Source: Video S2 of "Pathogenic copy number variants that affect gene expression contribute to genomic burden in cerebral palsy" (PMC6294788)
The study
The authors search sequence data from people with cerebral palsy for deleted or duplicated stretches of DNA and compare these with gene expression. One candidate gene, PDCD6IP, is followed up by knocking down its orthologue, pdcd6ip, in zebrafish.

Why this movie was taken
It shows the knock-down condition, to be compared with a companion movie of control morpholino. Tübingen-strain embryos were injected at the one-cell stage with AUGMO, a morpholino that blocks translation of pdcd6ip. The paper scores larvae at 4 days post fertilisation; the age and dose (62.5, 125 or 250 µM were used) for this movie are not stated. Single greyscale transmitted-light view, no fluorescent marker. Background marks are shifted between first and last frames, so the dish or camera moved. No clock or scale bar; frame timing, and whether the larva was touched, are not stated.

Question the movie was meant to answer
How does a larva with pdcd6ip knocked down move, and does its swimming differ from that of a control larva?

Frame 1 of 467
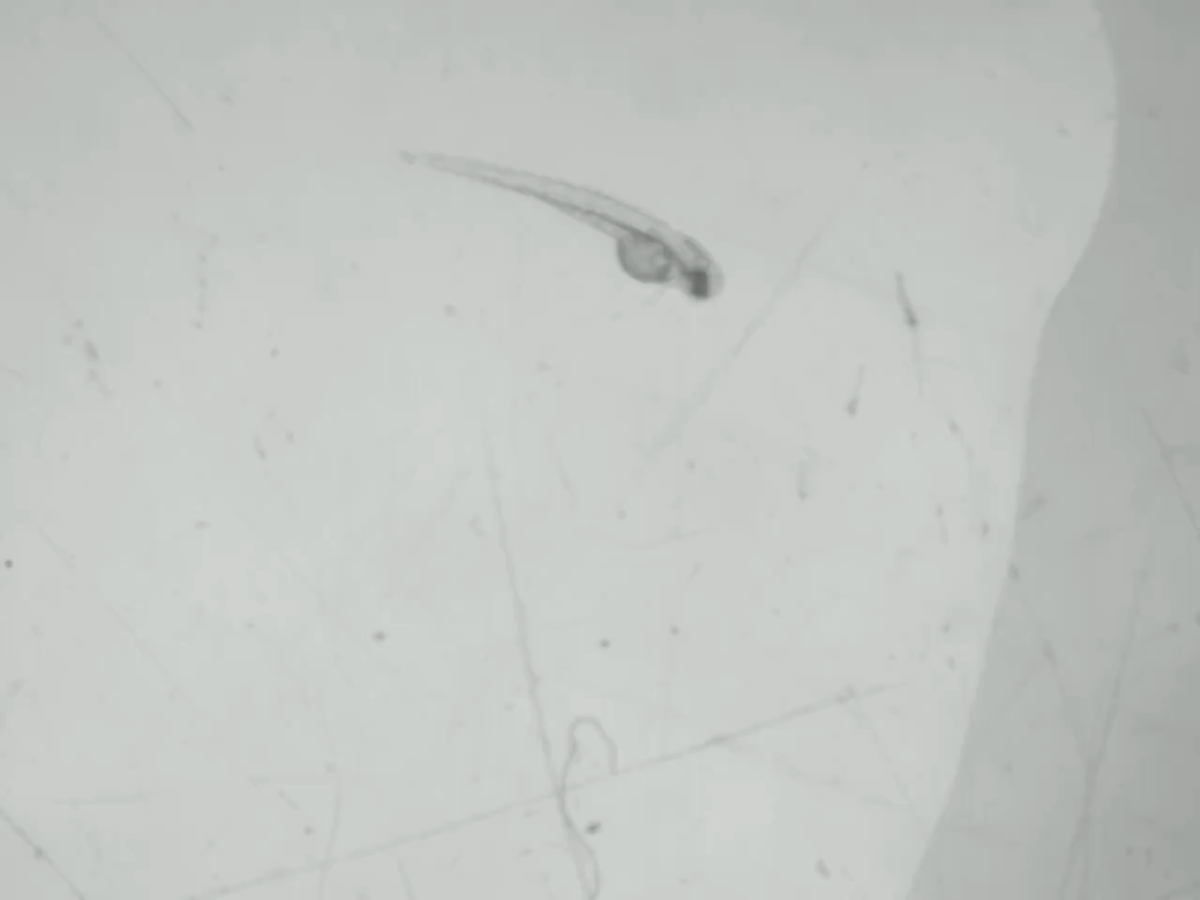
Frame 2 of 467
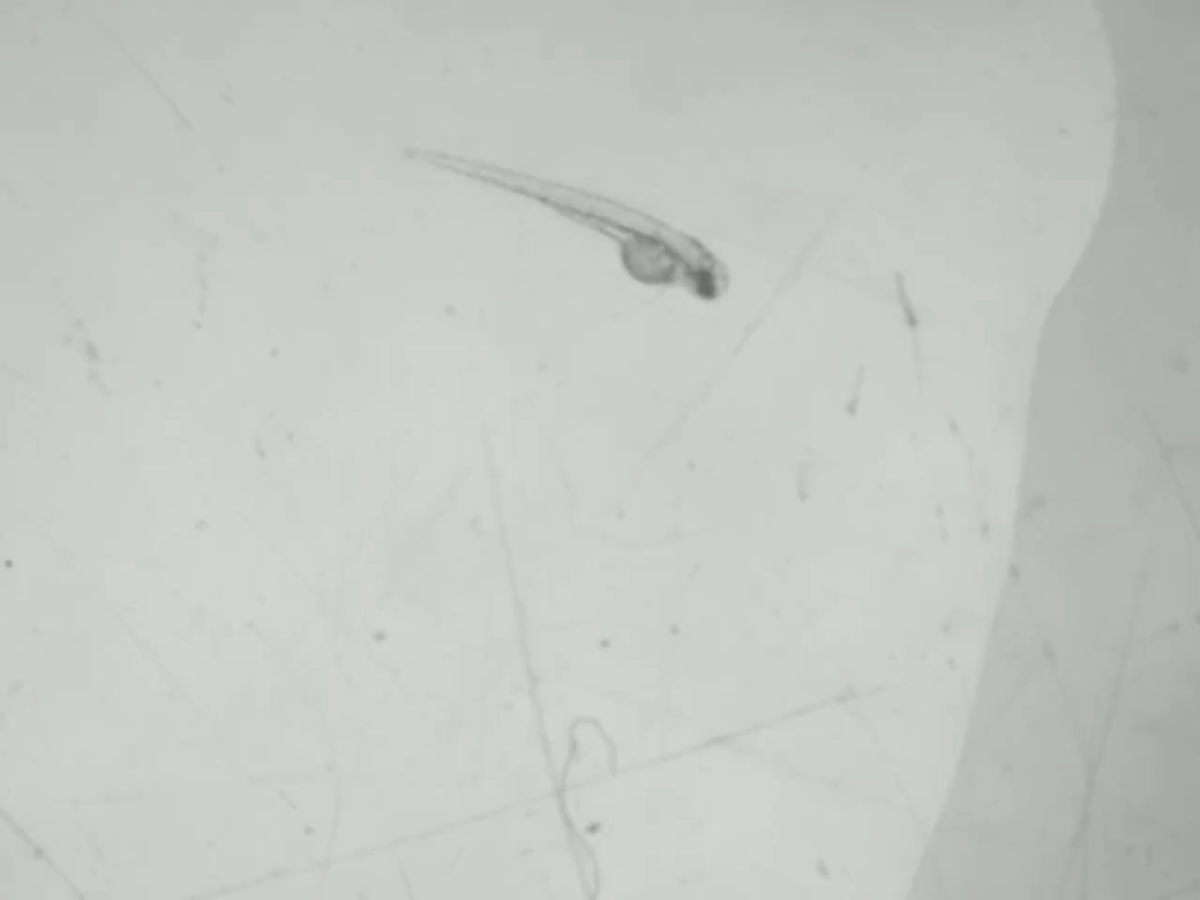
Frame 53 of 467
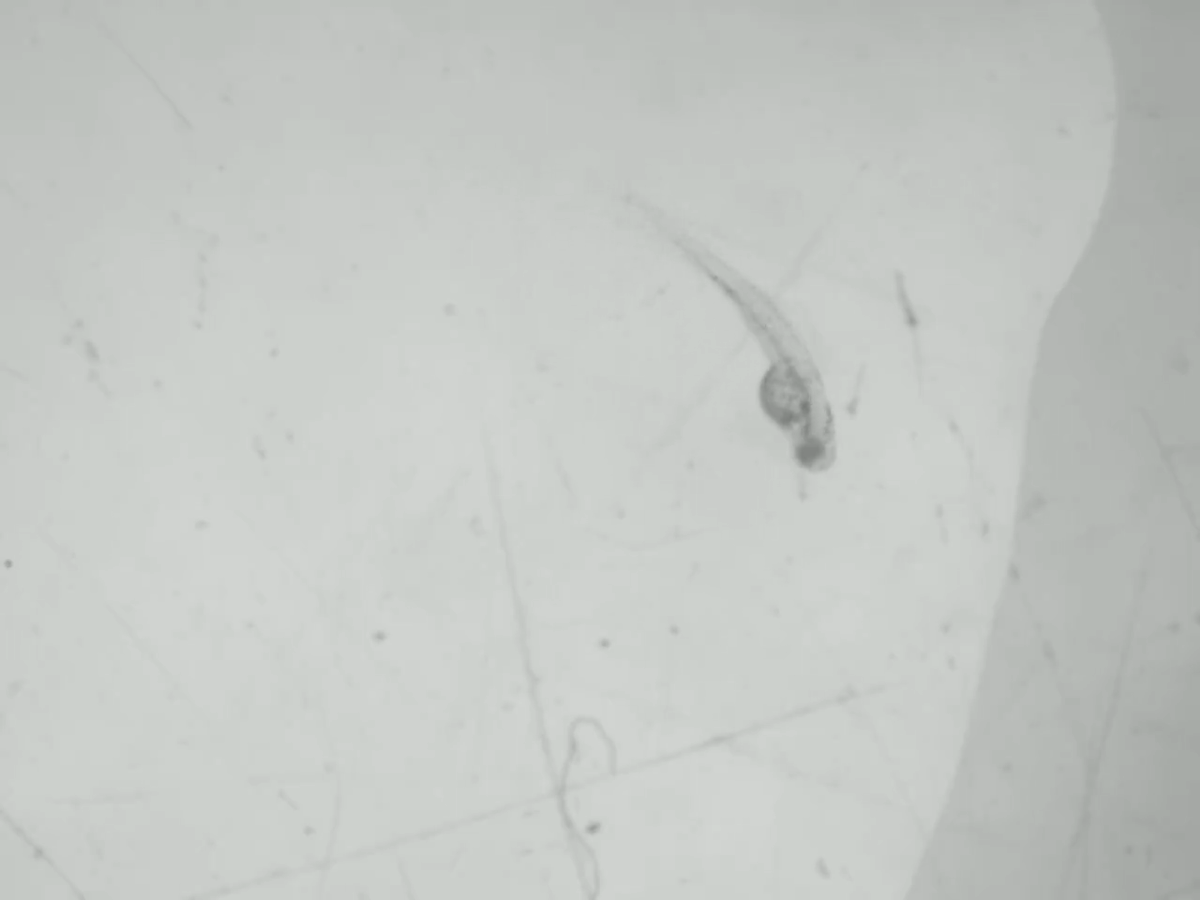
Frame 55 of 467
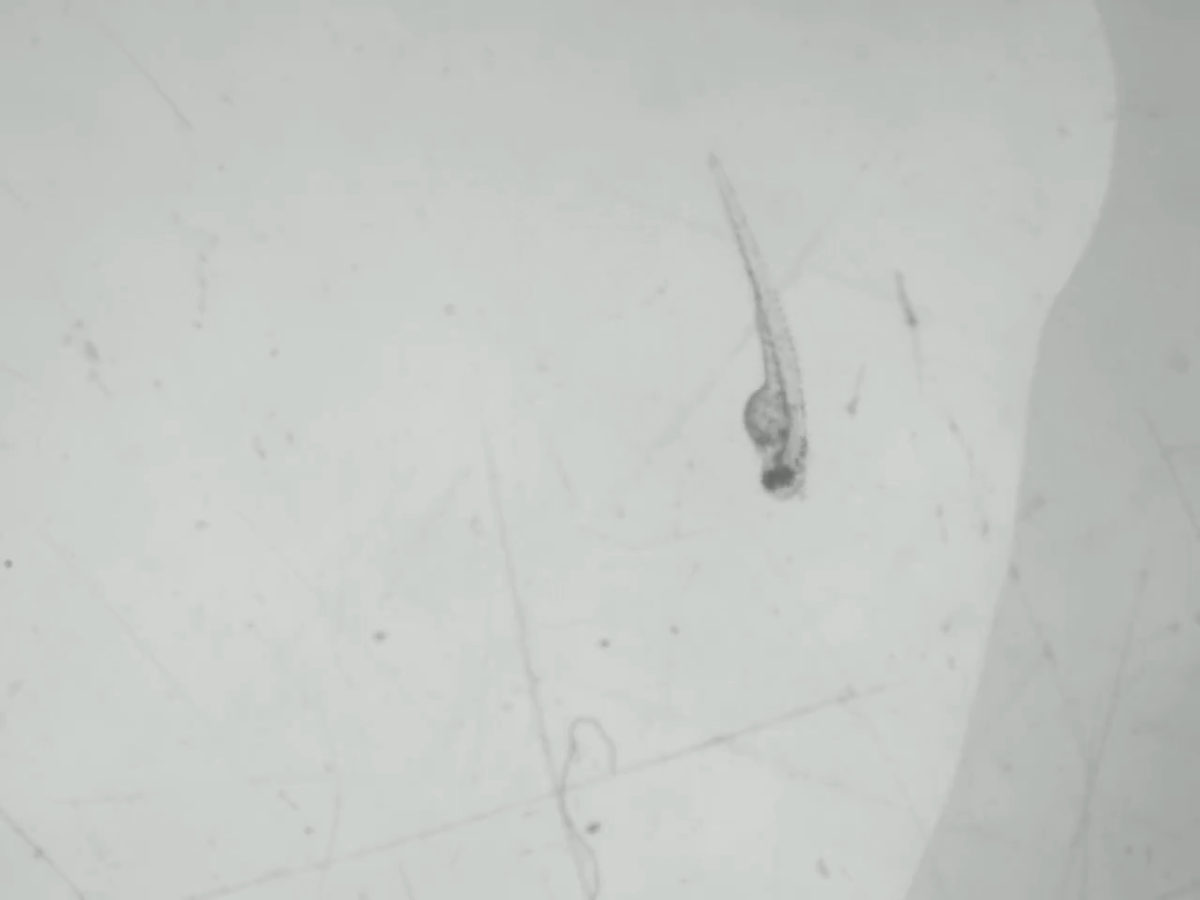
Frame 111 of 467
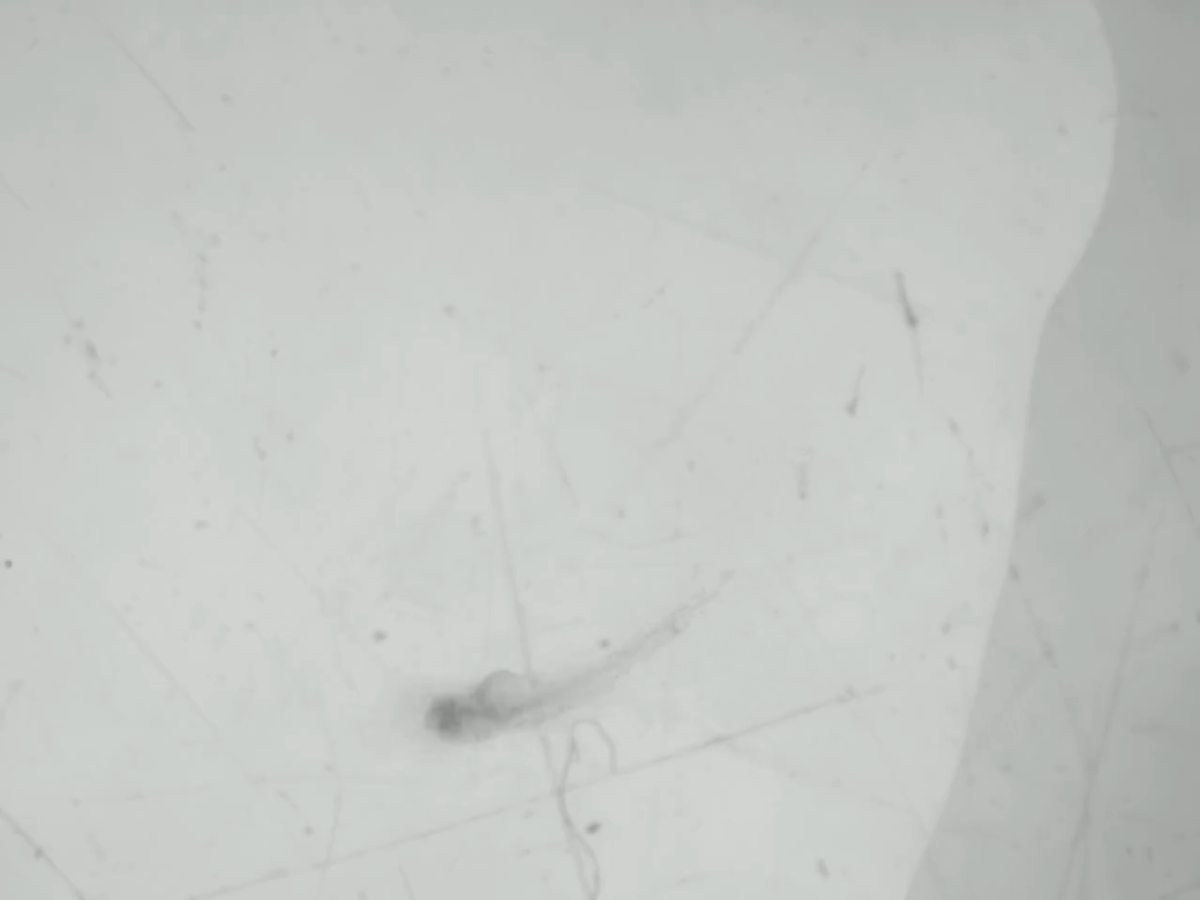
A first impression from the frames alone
The separate turns add up to about two full rotations in one direction. Seen: read by eye, heading rotates one way from the first pose through frames 55, 101, 113, 138 and 151, adding most of a full circle. It does so again from 240 through 253, 264, 276, 284 and 317, and again from 402 to 414. No large lasting turn the other way is visible, apart from brief reversals near 201 and 377. Both unseen gaps end with a heading that a further turn in the same direction would explain. Inference: this is circling with a nearly constant sign, stronger than the frequent bellyward turning described in the notes. It persists before the tool appears and when the tool is on either side. One-sided vestibular tone, asymmetric reticulospinal or muscle drive, or drag from a side-hanging yolk could each cause it. The nearly straight bursts at 381-383 and 424-430 show that it is not obligatory.

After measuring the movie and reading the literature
Knockdown fish larva keeps turning one way
One pdcd6ip-knockdown zebrafish larva made all 16 of its visible quick turns clockwise, about 1.7 full turns in view, but because it nearly always lay with its belly on that same side the film cannot tell a left-right bias from turning toward the belly.

A larva that cannot swim straight may be erratic or may steer steadily one way. This pdcd6ip knock-down larva does the second, but the film does not show why.

Two needed tests could not be run: turns from the other flank, and a control series. A third was run and did not support my leading reading: turn size does not follow how bent the body was beforehand (9 turns, Spearman -0.18).

What is seen: all 16 of 16 visible quick turns of 15 degrees or more are clockwise, 11 with the whole larva in view and 5 cut by the frame edge. Heading climbs in steps from 25 to 315 degrees over frames 1-204 and from 55 to 307 over frames 240-320; about 67 degrees follow at 380-430, read by hand. The visible sum is 1.7 rotations. 'About two' depends on unseen gaps. Smaller opposing changes exist: a slow drift of 25-30 degrees at 164-192, about 17 degrees at 380-394 and about 12 at 400-402. More than 250 degrees of turning precede the tool, and the dish rotates the other way.

What is confounded: in 6 of 6 measured side-view rests the yolk and the concave side of the tail face clockwise, and near-upright the bend vanishes, so it is a ventral bend. Ten of 11 whole-body turns start with the belly on the clockwise side. Clockwise and bellyward are therefore nearly the same thing here. A bent, yolk-heavy, side-lying body remains the simplest account, at about 40 percent. Against it, the one near-upright turn, at 147-151, is clockwise too, and the largest, at 131-136, starts oblique and nearly straight. A one-sided neural, ear or muscle drive stays open at about 25 percent. The larva is also pale and yolky beside the control and the paper's AUGMO larvae, so youth or delay may matter.

The source paper reports that such larvae were 'unable to swim in a straight line', plots an unsigned turning angle and scores tail curvature. It gives no direction or side posture in the passages read. Manganese-treated larvae that float on their sides, curve and circle are the nearest known case (PMC4213728); persistent one-way turning is also known in normal larvae after lights-out (PMC8685292). What is left as new is one signed count in one larva. Many larvae, with turns scored by sign, by the flank that is down and by body bend, would decide it.

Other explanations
1. One-sided neural, vestibular or muscle drive, about 25%. For: the near-upright turn at 147-151 and the nearly straight, oblique start at 131-136 (+78, the largest) are both clockwise; size does not follow bend. Against: only one truly upright turn; left-right and belly side are confounded in the other 10; no ear, nerve or muscle data.
2. Young or delayed larva that lies on its side with weak righting, not specific to pdcd6ip, about 20%. For: pale, round-yolked, unlike the control and the AUGMO larvae in Fig. S3. Age and dose unstated; untested.
3. Ordinary individual turn bias or a chance run, about 10%. For: wild-type larvae keep one turn direction after lights-out. Against: those larvae had normal balance. Not testable with one larva.
4. Tool or dish motion, about 5%. Against: more than 250 deg comes before the tool enters, with the dish still. For: several later turns are near or at tool contact.

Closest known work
Nearest opened: PMC4213728 (passages): manganese-treated larvae float on their sides, have curved spines and swim in circles, clockwise and anti-clockwise. Same: the combination. Differs: a toxicant; they propose long one-sided tail bends. Left as new: only the signed count in one pdcd6ip knock-down larva and its match to belly side.
PMC8685292 (opened at passages): persistent left or right turning in normal larvae after loss of light. Differs: light-driven; balance normal.
PMC6294788 (source, opened): not straight, unsigned angle.
PMC12405061 and PMC4931029: not opened, abstracts only; pdcd6ip and microcephaly; Alix knockout mice with ependymal cilia defects.
Searches found no signed turning in pdcd6ip-deficient fish.

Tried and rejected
Turn size against starting bend and yolk offset: no relation, against my own leading reading. Automatic tracking under the tool and after dish motion (most frames after 320, some at 275-313): dropped for hand reading. Dish rotation as the cause: wrong direction and too late. Low-difference frames occur at rest or out of view, so not evidence of a splice. A sign test on 16 of 16 not used: one animal, repeated posture. Control comparison: one turn only.

